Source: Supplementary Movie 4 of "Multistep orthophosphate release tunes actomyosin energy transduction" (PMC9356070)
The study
The authors ask how phosphate release from myosin II relates to the power-stroke, using molecular modelling, single-molecule fluorescence, mechanokinetic models and high-speed atomic force microscopy (hs-AFM).

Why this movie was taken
It is one of the hs-AFM recordings of purified rabbit skeletal muscle proteins: two-headed heavy meromyosin (HMM) bound to actin filaments on a mica-supported lipid bilayer, without ATP. The label says myosin-ADP-VO4: HMM with ADP (1-10 µM) and metavanadate (100 µM), used as an analogue of the ADP-phosphate state. There is no fluorescence; colour shows height. Panel a: AFM image. Panels b and c: apparently the same frame as a 3D surface plot with isoline filtering; in c, green lines, where drawn, mark actin and lever arm orientation, and + marks the barbed end. Below: atomic models of two heads, each on F-actin (salmon), showing the angle measured. Usual rate 150 ms per frame; printed clock 0.15 to 2.70 s. The scale bar length is not given for this movie (30 nm in the related figure).

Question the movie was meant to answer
How are the lever arms oriented relative to actin under this condition, and does the orientation of a given head stay the same or change over time?

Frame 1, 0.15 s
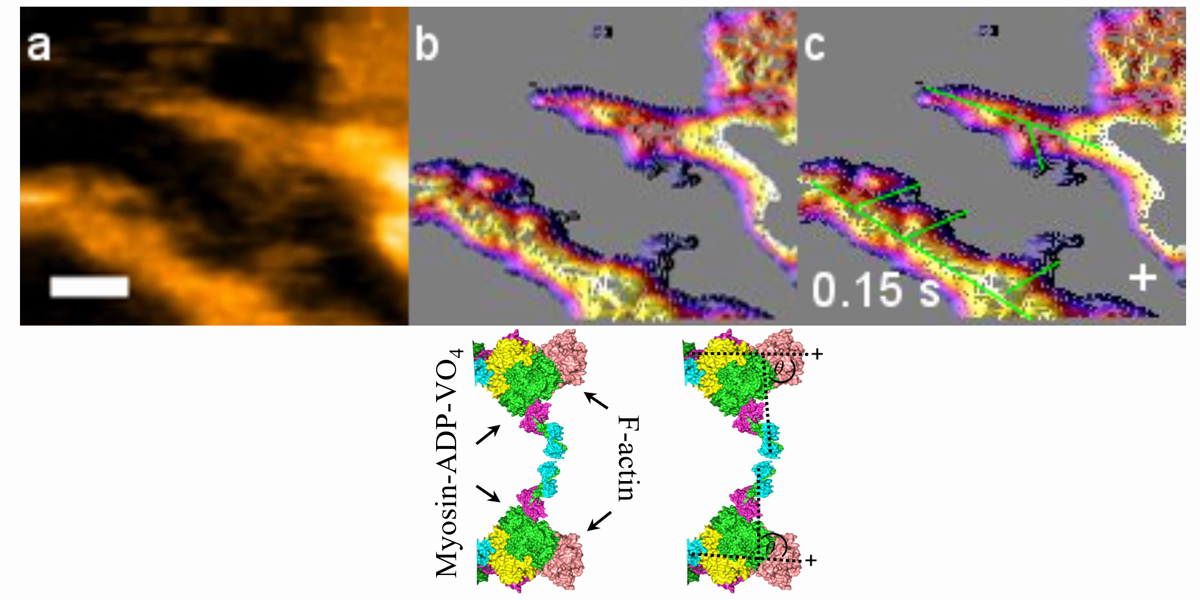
The system is a reduced actomyosin motor: two actin filaments carrying two-headed HMM fragments, whose heads bind actin and whose light-chain-bearing lever arms project outward. In the working cycle, ATP hydrolysis primes the lever. A head holding ADP and phosphate then binds actin and swings its lever toward the barbed end, and phosphate release accompanies this step in an order still debated. Here vanadate stands in for phosphate and there is no ATP, so the heads should not run repeated cycles. The question is whether actin-bound heads keep the lever primed or let it swing while the phosphate analogue is, presumably, still bound.

At 0.15 s both filaments are already occupied: the lower carries three marked levers and the upper one, all projecting into the gap between them. If the barbed-end mark applies to both filaments, the traced levers lean toward that end at roughly 50 to 60°, more acute than the near-perpendicular levers in the models. That resembles a swung posture, but the protrusions are diffuse in the raw image and the lines are the authors' fits to a surface projection. Vanadate occupancy is also not visible, so some heads could hold only ADP or be nucleotide-free. One frame cannot show whether these angles are stable.

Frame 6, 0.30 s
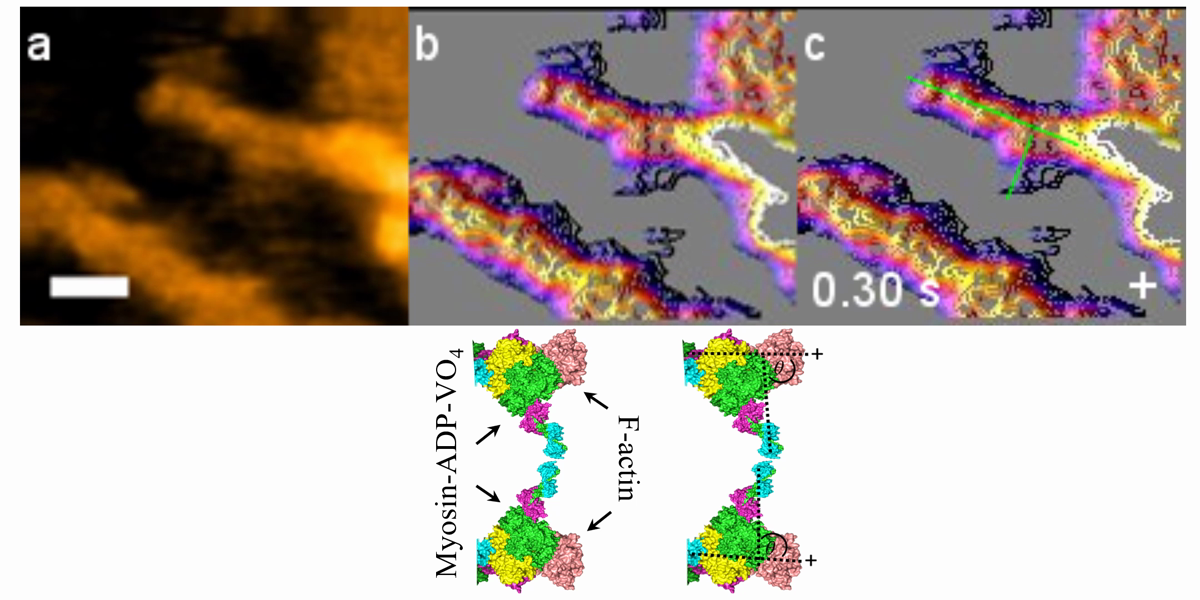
The one lever still traced, on the upper filament, now stands almost perpendicular to actin, at roughly 85 to 90° to the barbed-end direction compared with about 55° before. If both traces follow the same head, its lever has tilted away from the barbed end, opposite to a power-stroke and closer to the near-perpendicular models. That weakens my reading of a settled, swung posture. With no ATP to re-prime the head, this could be a thermally driven reversal while vanadate stays bound, bending of a compliant lever, or the partner head coming into view. The protrusion is faint and the filament itself shifted slightly, so a two-frame change could also be fitting error.

The lower filament has no traced levers now, but this does not show detachment: the raw image still has a short projection at its left part, and faint material remains beside it farther along. Those levers are probably too mobile or too low to resolve in this scan.

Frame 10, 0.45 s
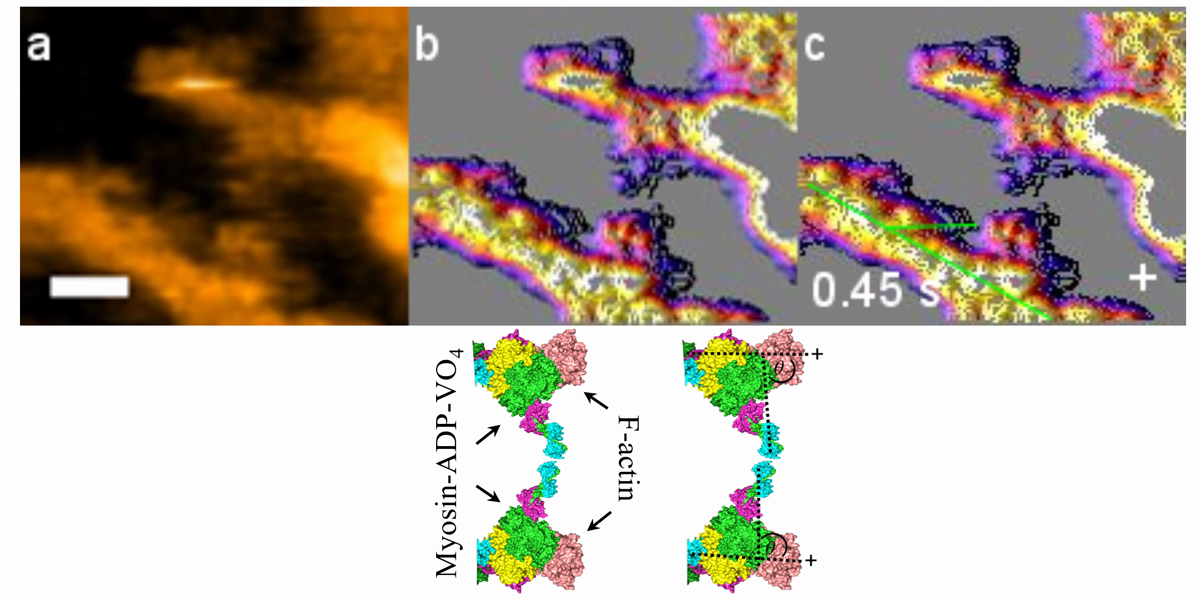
The lower filament again carries a resolvable myosin projection, which supports my view that its heads were not simply lost at 0.30 s. Its one traced lever leans strongly toward the marked barbed end, at about 30° to actin, well below the near-perpendicular models and more acute than the 50 to 60° levers of the first frame. If the trace is right, a nominally ADP-vanadate head can occupy a strongly swung posture. Head identity is uncertain, though, so this is not a demonstrated stroke.

A compact knob has also appeared beside this filament, just beyond the traced tip, where only faint material lay before. It could be where the two levers of one HMM converge, a neighbouring head, or a mobile head caught at rest. Because the lever's link to the knob is faint in the raw image, the angle could partly reflect that choice. The upper filament has no trace, but diffuse material still hangs beneath it, so its near-perpendicular lever can be neither confirmed nor ruled out.

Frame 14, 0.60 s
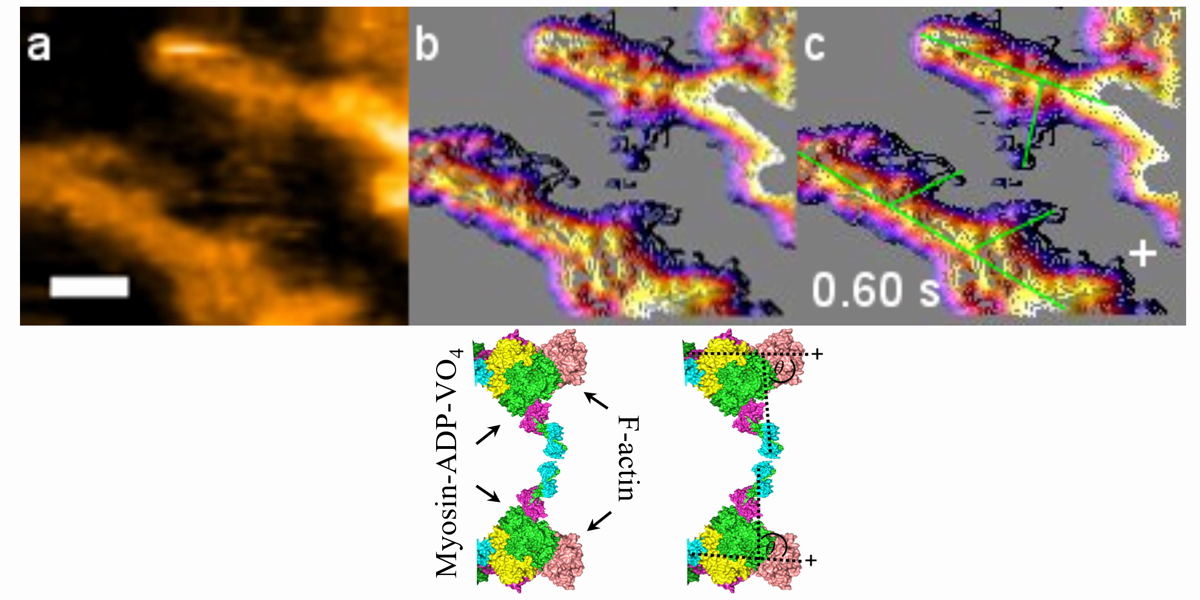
The actin-bound heads now show two lever postures at once, so this condition does not appear to hold every lever in one orientation. On the upper filament a lever is traced again at about 80° to the barbed-end direction, close to the 0.30 s value. If it is the same head, it has probably kept a near-perpendicular, pre-stroke-like lever. On the lower filament two nearly parallel levers lean toward the barbed end at 55 to 60°, as at 0.15 s.

The left one is rooted where the 30° lever was, so that extreme lean was probably a brief thermal excursion or a trace drawn toward the knob, rather than a settled swung posture. The compact knob is gone; low, scan-line-streaked material lies near the second lever, as expected of a mobile head or lever moving during the scan. Exchange of vanadate among heads could explain the mixture, but nucleotide state is invisible here.

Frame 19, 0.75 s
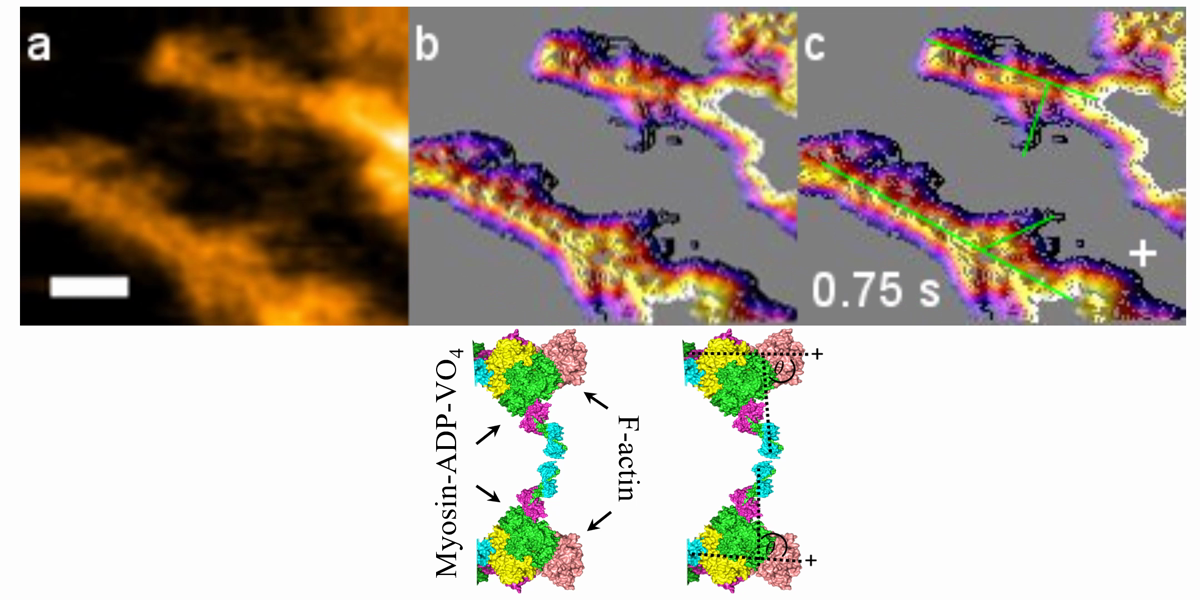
Two actin-bound heads probably held their different lever postures for another 150 ms, which makes the mixture at 0.60 s less likely to be a one-frame fluctuation. On the upper filament the traced lever stands at about 90° to the barbed-end direction, against roughly 80° before. That is within tracing error, and diffuse material still hangs from actin there. On the lower filament the right-hand lever again leans toward the barbed end at about 55°, from nearly the same root.

If each trace follows one head, orientation outlasts a scan, although a lever flickering faster than 150 ms would be recorded only as an average. The persistent difference could reflect bound versus lost vanadate, or two lever positions available to ADP-vanadate heads; the movie cannot separate these.

The left-hand lever on the lower filament is no longer traced, and only a low, irregular edge remains near its root. Its lever has probably become too mobile or too low to resolve, but detachment is possible.

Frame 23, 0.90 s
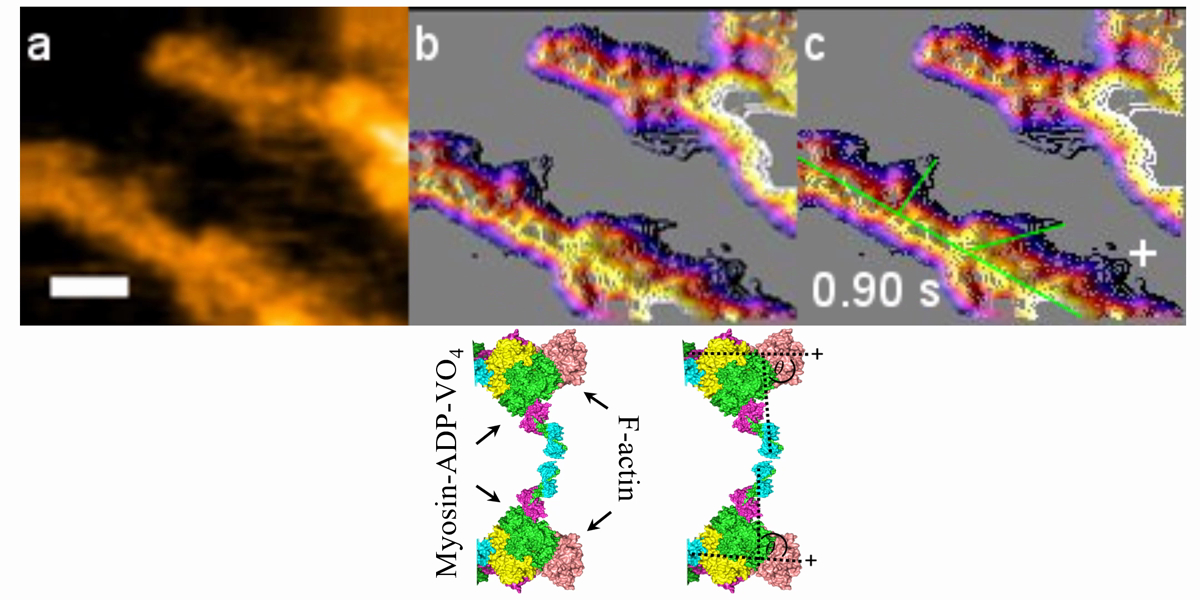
The lower filament now carries both lever postures at once, so the mixture cannot be explained by the two filaments having opposite polarity. A lever on its left part is traced at about 85° to the barbed-end direction, over a short projection visible in the raw image, while the right-hand lever leans at about 45°. The two levers diverge rather than converging, so they probably belong to different HMM molecules.

If the left lever belongs to the head that leaned at 55 to 60° at 0.60 s, it has tilted away from the barbed end, which favours a mobile lever over detachment. With no ATP to re-prime it, that would be thermal reversal or bending, though a neighbouring head could also have come into view. The right-hand lever's change from 55° is probably within error, so its leaning posture persists.

The upper filament has no trace, but a bulge still hangs where its lever stood, so that head is probably still bound with its lever unresolved. More scan-line streaks in the gap suggest mobile material.

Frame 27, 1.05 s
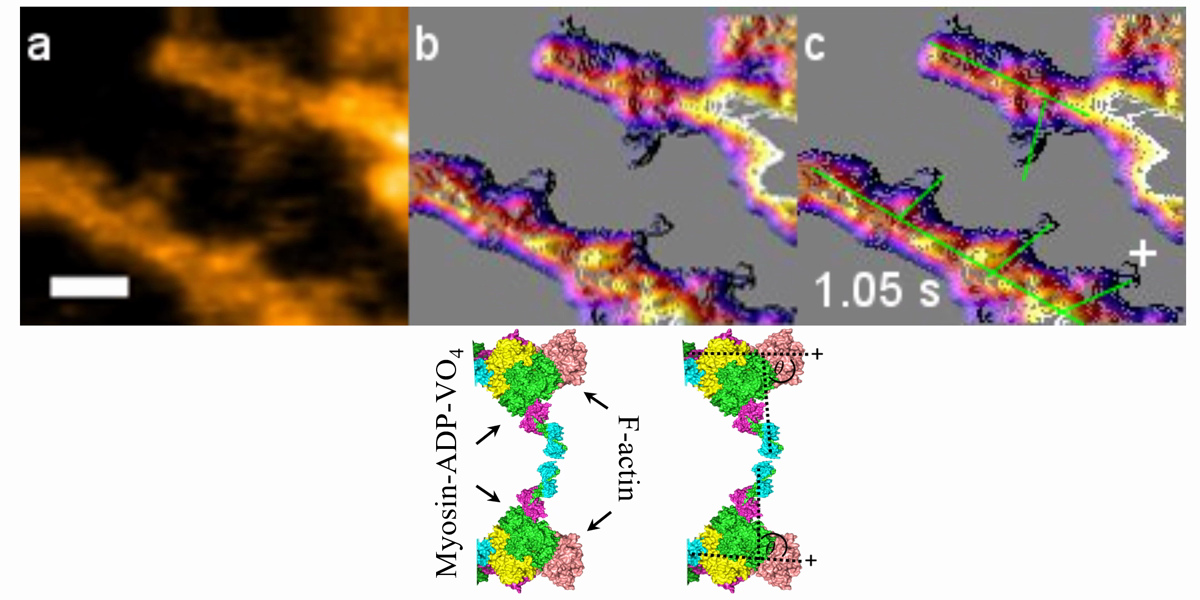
Four actin-bound heads are resolved together, and their levers span about 55 to 80° to the barbed-end direction, which looks more like a spread than two fixed postures. The upper filament's lever is traced again at about 80°, with a faint patch beyond the filament edge in the raw image. Its return near the earlier 80 to 90° supports a persistent orientation there and my view that this head had stayed bound.

On the lower filament, the left lever reads about 70° (85° before) from nearly the same root, over a clear raw projection. The middle lever reads about 70°, against 45°, but its root lies farther toward the barbed end, so it could be a partner or neighbouring head rather than one lever tilting back. Its outer part is faint and streaked, as expected of a mobile lever. A third lever is traced nearer the barbed end at about 55°.

These intermediate angles weaken a simple vanadate-bound versus vanadate-lost split; thermal bending and tracing error probably contribute.

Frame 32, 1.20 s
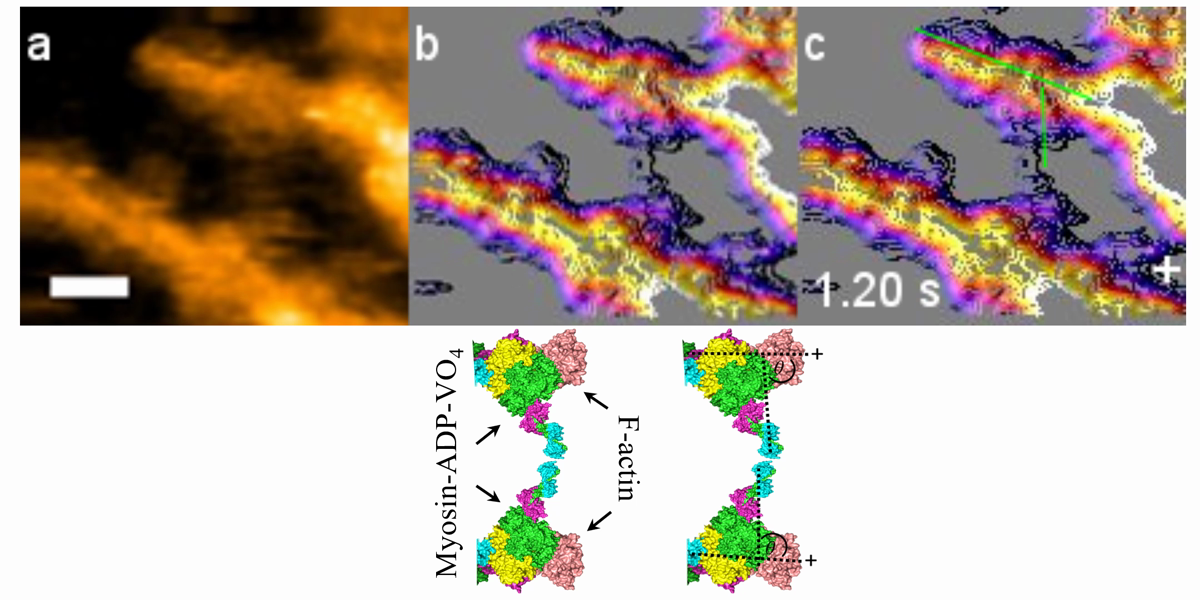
The upper filament's lever now leans modestly further toward the barbed end, to about 65 to 70° from roughly 80°, on almost the same root. The direction fits a power-stroke, but a change this small is probably thermal bending or tracing error. If it is one head, its lever has wandered between about 65 and 90° without reaching the strongest leans traced on the lower filament, so its orientation is loosely kept rather than fixed.

Faint, streaked material fills more of the gap, and the filtered surface joins the lever's tip to material above the lower filament. One HMM could be bridging the two filaments with its two heads, but a mobile lever or loose protein is as likely, because both filaments also look broader, suggesting a changed height cut-off.

The lower filament has no traces, yet a rounded bump persists near its left lever. That head probably remains bound; the middle and right levers cannot be separated from the streaks.

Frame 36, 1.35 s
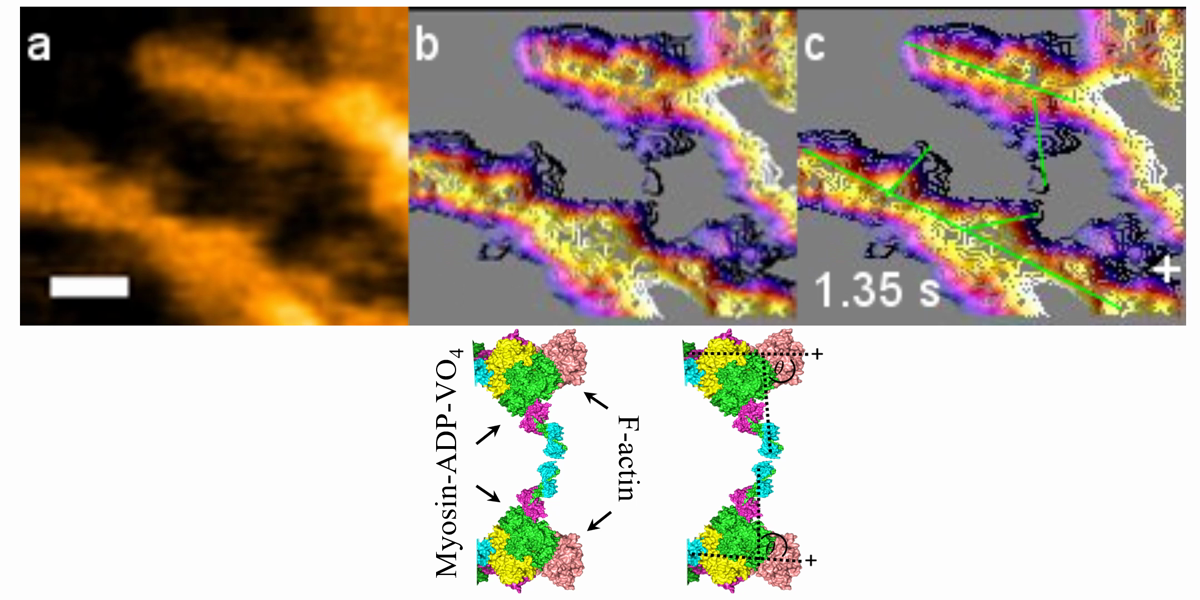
The heads hidden by streaking at 1.20 s are resolved again, so the lower filament probably kept its HMM, and its levers once more differ in posture. The left lever reads about 75° to the barbed-end direction, against about 70° when last traced, over the bump that persisted while it was untraced. That head has probably stayed bound with its lever loosely held.

The lever farther toward the barbed end leans at about 40°, close to the 45° at 0.90 s. If it is the same head, it has returned to a leaning posture, supporting the idea that the 70° lever at 1.05 s was a neighbour or partner. However, it lies along a broad shoulder merging with actin, so 40° is poorly constrained.

The upper lever remains near 65°, so its modest lean has lasted two scans. Its tip no longer joins the lower filament's surface, which weakens the bridging idea: the earlier link was probably mobile protein or the height cut-off.

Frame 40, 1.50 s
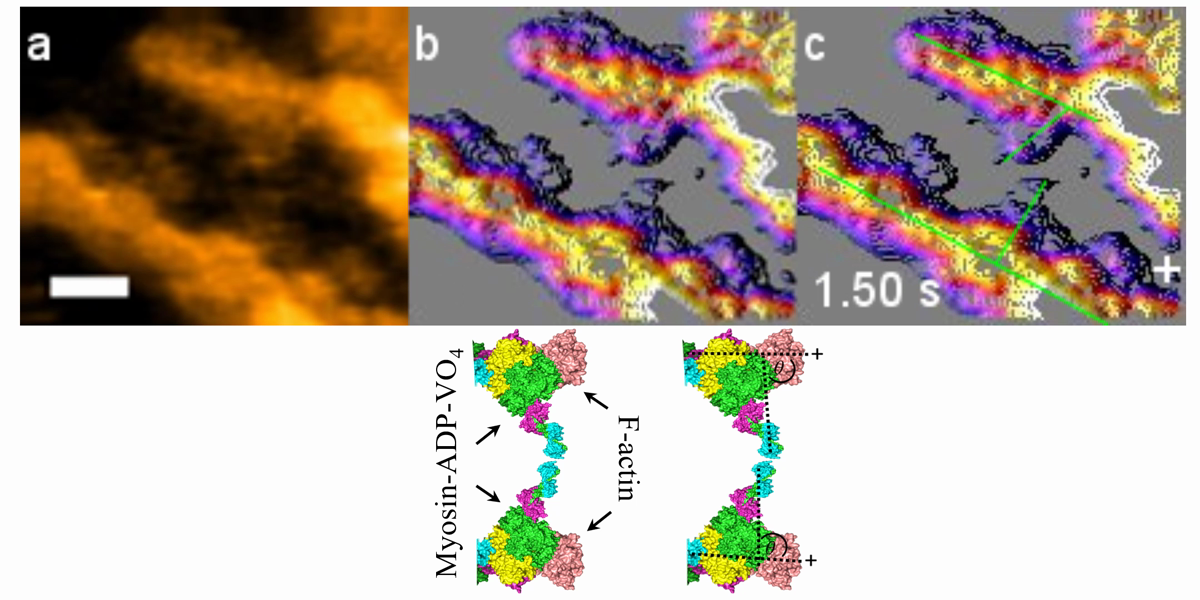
The upper filament now shows a lever tilted away from the barbed end, the first past perpendicular in this movie: about 115°, against 65° at 1.35 s. Such a posture fits a primed, pre-stroke-like head. If it is the same head, my earlier 65 to 90° range was too narrow, and its lever has reversed by about 50° without ATP, probably by thermal motion. However, the new root lies closer to the barbed end, so a partner or neighbouring head is equally plausible. A broad projection hung here in both frames, so part of the change could be the choice of axis.

On the lower filament, the one traced lever stands at nearly 90°, its root also displaced toward the barbed end from the 40° lever, so it need not be that lever tilting back. Its outer part is faint and streaked. The left lever is unresolved among low, diffuse material along actin, which suggests mobile protein there but does not show detachment.

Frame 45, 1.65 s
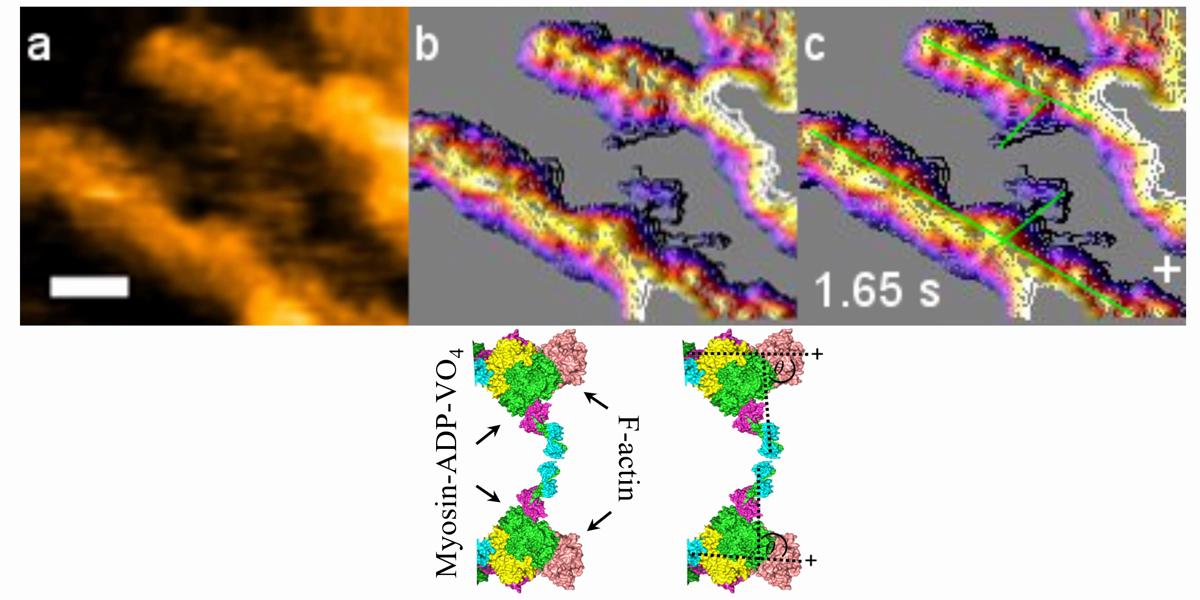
The lever past perpendicular on the upper filament probably outlasted one scan: it is traced at about 110° to the barbed-end direction, against 115°, over a low fringe in the filtered surface. That strengthens a primed-like posture as more than a single-frame fit. Its root has moved back toward the pointed end, however, and the traced projection is shorter, so a return of the earlier 65° head with its lever reversed, or a different partner head, remains possible.

On the lower filament, the lever leans to about 70° from nearly 90°. Its root lies on a similar shoulder of actin, so one bound head has probably tilted modestly toward the barbed end. This is the power-stroke direction, but its faint, streaked outer part fits thermal bending or tracing error equally well.

The diffuse material along the left part of this filament has largely cleared and the left bump is less distinct. That head may have detached or laid its lever against actin; the clearing also suggests much of the material was mobile protein.

